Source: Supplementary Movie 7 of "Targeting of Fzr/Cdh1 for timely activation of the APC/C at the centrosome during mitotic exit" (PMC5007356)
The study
The authors work on the APC/C, a ubiquitin ligase that marks cell-cycle proteins for destruction, and its activator Fzr (Cdh1) in Drosophila. They ask whether where Fzr sits in the cell matters for its action on target proteins, including the centrosomal kinase Aurora A.

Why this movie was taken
It is the control for comparison with neuroblasts under fzr RNAi or expressing an altered Aurora A. It films neuroblasts (neural stem cells) from third-instar larval brains, dissected and slightly squashed. The neuroblast driver wor-Gal4 expresses Aurora A-GFP (green, reports the kinase and its amount) and mCherry-Tubulin (red, microtubules, used to follow mitosis). Single panel, both colours merged; single optical sections, spinning disk confocal, 100x lens, 30 s apart. The printed clock (min:s) runs from -02:30 to 23:00; zero is probably anaphase onset, the reference used in the paper, but the caption does not say so. Scale bar 5 µm. The authors measured green signal at the apical centrosome, the one inherited by the daughter neuroblast.

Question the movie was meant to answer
How does the Aurora A-GFP signal at the centrosomes behave over time as a control neuroblast divides?

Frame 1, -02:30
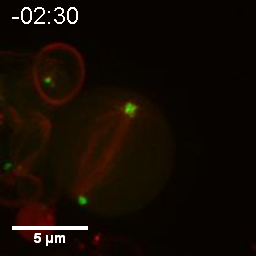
The large cell is a neuroblast in mitosis, probably metaphase: microtubules form a bipolar spindle about 7 µm long, with an Aurora A-GFP focus at each pole. Chromosomes are unlabelled, so the stage rests on spindle shape and on the clock, if zero is anaphase onset.

Fly neuroblasts divide asymmetrically, renewing the stem cell apically and budding off a small ganglion mother cell basally. Aurora A, recruited to maturing centrosomes and activated there and on spindle microtubules, promotes pericentriolar material assembly and spindle building. In other work, APC/C first acts with Fzy (Cdc20) to trigger anaphase; Fzr (Cdh1) then takes over in late mitosis and targets Aurora A for destruction. This control tests when the kinase leaves the centrosomes, although falling signal could mean either degradation or release.

For now Aurora A is high at both poles, with only a faint haze in the cytoplasm, as expected before Fzr acts. The upper focus is larger and has short astral microtubules around it; it is probably the apical centrosome, which is typically bigger in neuroblasts, though one optical section can distort this difference. Smaller neighbouring cells, probably earlier progeny carrying inherited driver products, show weaker Aurora A spots and microtubules around their edges, consistent with interphase.

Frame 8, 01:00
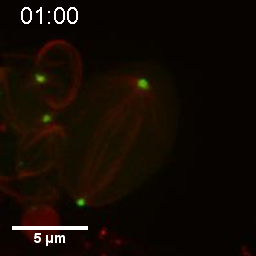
The neuroblast has entered anaphase and is pushing its spindle poles apart, while Aurora A stays on both centrosomes. Pole-to-pole distance holds near 6.5–7 µm until just before zero, then rises to almost 9 µm by 01:00, so zero fits anaphase onset, although the chromosomes remain unlabelled. The microtubules splay into a broader, more open array, and the cell stretches along the spindle axis, mostly at the presumed apical end. Sliding of overlapping midzone microtubules and astral pulling probably drive this.

APC/C-Fzy has presumably already triggered separase, yet the Aurora A foci remain bright. The apical one is slightly more compact, perhaps from early pericentriolar material shedding or focus. Substantial loss of the kinase from centrosomes therefore does not coincide with anaphase onset, consistent with a later Fzr step.

Next to it, two close Aurora A spots brightened and separated to about 2.6 µm, probably a centrosome pair; if so, that neighbour may be approaching mitosis rather than in quiet interphase, though focus shift could contribute.

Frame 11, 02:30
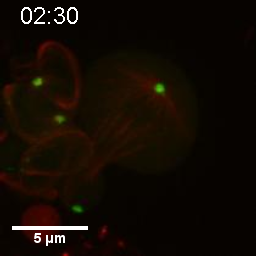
The neuroblast has begun cytokinesis, cutting itself unequally while Aurora A still sits on its centrosomes. A furrow indents the free side by 01:30 and narrows the connection to a thin neck by 02:30, close to the basal pole, leaving a large apical cell and a small bud, the future ganglion mother cell. This supports the earlier guess about which pole is apical. An actomyosin ring, positioned by midzone and cortical polarity cues, probably drives the constriction.

The poles move only from about 9 to 9.6 µm apart, so elongation is slowing. Spindle microtubules thin out near the poles and gather into bundles converging on the neck, while the apical centrosome fans astral microtubules along the cortex.

The apical Aurora A focus remains compact and bright; the basal one looks flatter and somewhat dimmer, perhaps pressed against the cortex or slightly out of focus. Any Fzr-dependent removal at the apical centrosome has therefore not visibly taken effect by mid-furrowing.

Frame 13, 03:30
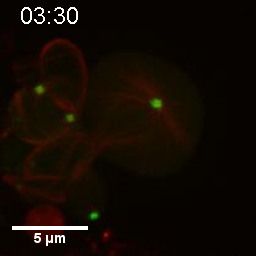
The neuroblast is passing from spindle elongation into telophase, remodelling its microtubules while keeping most of its Aurora A on the apical centrosome. The poles, which had been moving apart, now approach each other, from about 9.6 to 8.4 µm, mainly because the apical centrosome moves roughly 1 µm inward from the cortex. Cortical pulling has probably weakened, and astral pushing or the cell rounding up after furrowing may add to this.

The midzone microtubules, several separate bundles before, converge into a tapered bundle through the neck, as expected when the furrow compacts the central spindle. The apical aster meanwhile forms two thicker arms across the daughter neuroblast, perhaps around a reforming nucleus.

The apical Aurora A focus looks slightly duller and more ragged at 03:30, but neighbouring foci fade too, so focus or bleaching could explain this; sustained loss is not yet established. The basal focus becomes rounder, so its earlier flattening was transient. The neighbouring pair stays about 2.7 µm apart, giving no further support for approaching mitosis.

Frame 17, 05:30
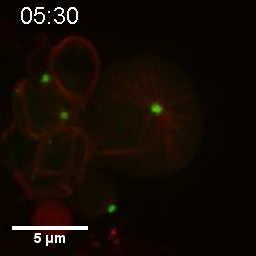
The neuroblast is finishing telophase, with its two daughters still apparently linked by a midzone remnant and Aurora A still concentrated at both centrosomes. The poles draw closer, from about 8.4 to 7 µm by 04:30, then hold. This time it is mostly the ganglion mother cell's centrosome that moves, probably because the small daughter rounds up against its sister.

On the neuroblast side, the midzone microtubules thin into a single straight bundle ending at the division site, as expected when a closing furrow compacts the central spindle. Whether abscission has occurred cannot be seen. The apical centrosome's two heavy arms loosen into a broader fan of fine microtubules. They border a tubulin-poor zone, which modestly supports a reforming nucleus.

The apical Aurora A focus is still compact and bright, so its ragged look at 03:30 was not the start of sustained loss. If Fzr is already active, it has not visibly depleted this pool more than five minutes after probable anaphase onset. The neighbour's centrosome pair stays about 2.7 µm apart and forms no spindle.

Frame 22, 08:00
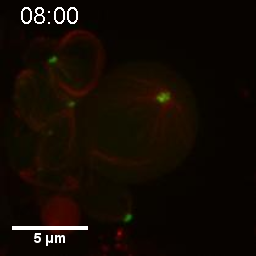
The neuroblast is entering interphase, and its apical centrosome is loosening and beginning to hold less Aurora A. The focus turns from compact to ragged from about 06:30, and by 08:00 it is a lumpy cluster with roughly a quarter less signal than at 06:00. The ganglion mother cell's focus stays compact but dims by about a third, and the neighbouring foci dim as well, so a shift of focal plane could explain part of the fall. The lumpy shape is particular to the neuroblast's centrosome; pericentriolar material coming apart or centriole separation could produce it. This is at most the start of Aurora A loss.

The midzone remnant bows from a straight bundle into an arc, and microtubules from the apical centrosome curve around a widening tubulin-poor zone, strengthening the case for a growing daughter nucleus that pushes microtubules aside. The centrosomes move apart again, from about 7 to just over 8 µm, as the neuroblast's shifts apically and the ganglion mother cell's moves farther away along its outer cortex.

The neighbouring Aurora A pair may belong to two cells, since the upper focus now sits on the round cell's edge and sends microtubules into it. A microtubule strand also runs from it toward the lower focus, so this stays open.

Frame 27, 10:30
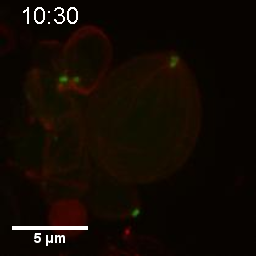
The neuroblast is moving its apical centrosome out to the cortex as it settles into interphase, and during this move that centrosome loses about half of its Aurora A. The fall is continuous from 08:00, leaving a little over a third of the telophase level by 10:30. The ganglion mother cell's focus and the brighter neighbouring focus hold nearly steady over the same minutes, so bleaching cannot explain the loss. The focus also stretches into two lobes about 0.3 µm apart around 09:00. Centrioles are known to disengage and separate after mitosis in these cells (PMC7433902), so the lobes may be separating centrioles, although clumps of pericentriolar material would look similar. The timing fits Fzr becoming active at mitotic exit, but release or shedding remains possible.

The centrosome closes from almost 2 µm to within about 0.3 µm of the cell edge, taking its distance from the ganglion mother cell's centrosome from about 8.1 to 10.1 µm. Dynein-based cortical pulling or crowding by the growing nucleus could drive this; in other work, the active centrosome is held at the apical cortex by its astral microtubules (PMC10074082).

The midzone arc fades by about 10:00, and the apical aster thins to a few microtubules along the cortex, consistent with interphase remodelling, though tubulin also dims in neighbours. The neighbouring foci converge from about 3.2 to 0.9 µm, with microtubules between them, so whether they belong to one cell or two is uncertain.

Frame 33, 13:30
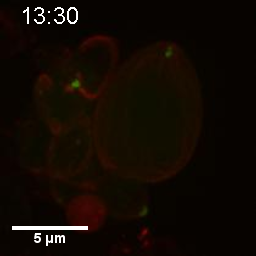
The ganglion mother cell now loses Aurora A from its centrosome, while the neuroblast's loss slows. The ganglion mother cell's focus declines steadily from about 11:00, falls to about half its 10:30 level and flattens into a crescent against its outer cortex. The neuroblast's apical focus drops further by 11:00, then only slowly, leaving a small, dull spot with about a fifth of its telophase signal. The neighbouring focus stays bright, so bleaching alone is an unlikely cause, although two foci overlapping there could mask some loss. No extra Aurora A appears in the cytoplasm, which fits Fzr-driven destruction but cannot exclude release, because the amount shed would be too dilute to notice. Focus drift could add to the fall at the ganglion mother cell.

The neuroblast anchors its centrosome at a now tapered apical cortex and becomes longer and narrower. The separation from the sister centrosome barely grows, from about 10.1 to 10.6 µm, so outward migration is nearly over. Its internal microtubule bundle fades by about 13:00, leaving mainly cortical microtubules around a large tubulin-poor centre, probably the nucleus.

The neighbouring foci become almost indistinguishable where two cells meet, so their ownership remains unresolved.

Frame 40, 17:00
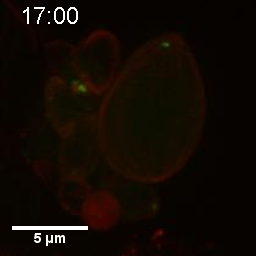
The two daughters now diverge: the ganglion mother cell keeps losing Aurora A from its centrosome, while the neuroblast's apical centrosome holds a small residual pool. The ganglion mother cell's focus fades from a crescent at 13:30 to a faint spot by 17:00, still on its outer cortex. The apical focus stays small and compact, no duller than at 13:30, so its loss has slowed or levelled off.

In other work, the neuroblast's centrosome retains some pericentriolar material and microtubule-nucleating activity through interphase, which could shelter this remnant. Fzr-driven destruction remains a plausible cause of the earlier fall, but this movie cannot separate it from release; at the ganglion mother cell, focus or bleaching may contribute.

The centrosomes stay about 10.6 µm apart, so apical anchoring appears stable. The neuroblast tapers further around that site, lengthening from roughly 9.2 to 9.8 µm, with tubulin mainly cortical. Pressure from shifting neighbours could contribute. The neighbouring foci resolve into two again, about 0.6 µm apart.

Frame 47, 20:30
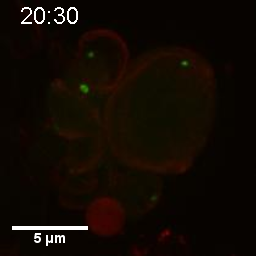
The two daughters' centrosomes keep diverging: the neuroblast's apical focus brightens slightly, while the ganglion mother cell's stays near its faint minimum. The apical focus is faintest between about 16:30 and 18:30, then gains roughly a third by 20:30, while the brighter neighbouring focus rises less steadily. This could be a little Aurora A returning to a centrosome that stays active in interphase, or the focus coming into a better plane as the cell changes shape. The ganglion mother cell's focus looks sharper at 20:30 without gaining signal. The cytoplasm shows no build-up of the kinase.

The neuroblast relaxes its taper and rounds up, shortening from about 9.8 to 8.2 µm, while its centrosome stays within about 1 µm of the apical cortex. The centrosomes come from about 10.7 to 9.1 µm apart through this shape change, with no sign of detachment. Easing pressure from neighbours or tilting of the cell could explain it.

The neighbouring foci separate from about 0.5 to 2.2 µm, fastest in the last minute, and the dimmer one now lies inside the round cell. The brighter one, at the cell border, resolves into a tight doublet from about 18:30, perhaps paired centrioles. Its ownership remains unresolved.

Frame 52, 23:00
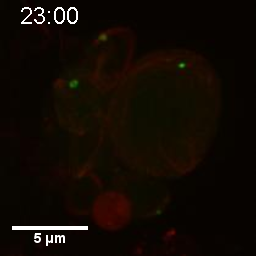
The neuroblast remains in interphase, and the small Aurora A pool at its apical centrosome continues to brighten modestly, with no new spindle. The focus stretches briefly around 22:30 and is compact again at 23:00, when it carries about half as much signal again as at its minimum. The ganglion mother cell's focus stays faint and shifts along its outer cortex, which accounts for most of the increase in centrosome separation from about 9.1 to 9.8 µm. The neighbouring foci do not brighten in step, so this is not a general gain in signal; partial re-accumulation and better focus both remain possible. A tubulin-rich patch at the neuroblast's basal cortex sends short microtubules inward by 22:00 without any visible Aurora A, so microtubules there may be organised independently of the labelled centrosome.

Across this control division, Aurora A outlasts anaphase and furrowing, then falls at the apical centrosome mainly between about 07:00 and 11:00, reaching roughly a fifth of its telophase level. This timing fits Fzr acting late, but this movie alone cannot separate destruction from release.

The dimmer neighbouring focus reaches the neuroblast-facing side of the round cell by 21:30 and returns along its rim, while the brighter doublet stays with the cell below, about 3.6 µm away. Before they overlapped, the brighter focus was the one at the round cell's edge. The two may therefore have exchanged places, and whether they belong to one cell or two stays open.

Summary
The neuroblast divides asymmetrically, renewing itself apically and budding off a ganglion mother cell basally, while Aurora A stays on its centrosomes until well after furrowing. At -02:30 a bipolar spindle about 7 µm long carries a strong Aurora A focus at each pole. The poles separate from about 0:00, reaching about 9.5 µm by 02:30, as a furrow pinches near the basal pole. Through telophase the midzone microtubules compact into a bundle, which bows by 08:00 and fades by about 10:00, while a tubulin-poor zone, probably the nucleus, enlarges. The apical focus turns lumpy from about 06:30, halves between 08:00 and 10:30 as the centrosome moves to the cortex, and reaches about a fifth of its telophase level by 13:30. The ganglion mother cell's focus dims somewhat by 08:00, holds, then falls from about 11:00. Small remnants persist, and the apical one brightens modestly after about 18:30. The timing fits APC/C-Fzr acting after APC/C-Fzy has presumably triggered anaphase, but the movie shows neither activator.

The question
In this control neuroblast, Aurora A stays high on both centrosomes through anaphase and furrowing, then falls in early interphase to a small remnant. Relative to 06:00, the apical signal is about three quarters at 08:00, a little over a third at 10:30, a fifth at 13:30 to 17:00 and a little over a quarter at 23:00. The ganglion mother cell's focus ends fainter still. The neighbouring focus holds nearly steady after 08:00, so bleaching does not explain the main fall. In the companion fzr RNAi movie the apical focus still keeps well over half of its signal near 19:30, which supports a need for Fzr. One cell per condition in single optical sections makes the exact rates uncertain, and this movie alone cannot separate destruction from release.

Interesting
The apical focus halves between 08:00 and 10:30 while the ganglion mother cell's hardly changes; the latter falls mainly after 11:00. The daughters may dismantle their centrosomes on different schedules. Confidence is moderate because focus drift contributes; z-stacks with Aurora A and a pericentriolar marker such as Centrosomin would test it.

The apical focus regains about half of its minimum signal between about 17:30 and 23:00, while the ganglion mother cell's does not. The neuroblast's centrosome is known to stay active at the apical cortex in interphase (PMC10074082), so it may begin rebuilding early, but better focus could give the same rise. Filming z-stacks to the next mitosis would decide.

Two neighbouring foci converge to about 0.5 µm or less and then part; the dimmer one roams the round cell while the brighter one, a tight doublet, stays below. Judged by brightness they may have exchanged places, so they could be one cell's centrosomes or two cells' centrosomes passing at a border. Squashing could also shift them. Membrane and centriole markers in intact brains would test it.

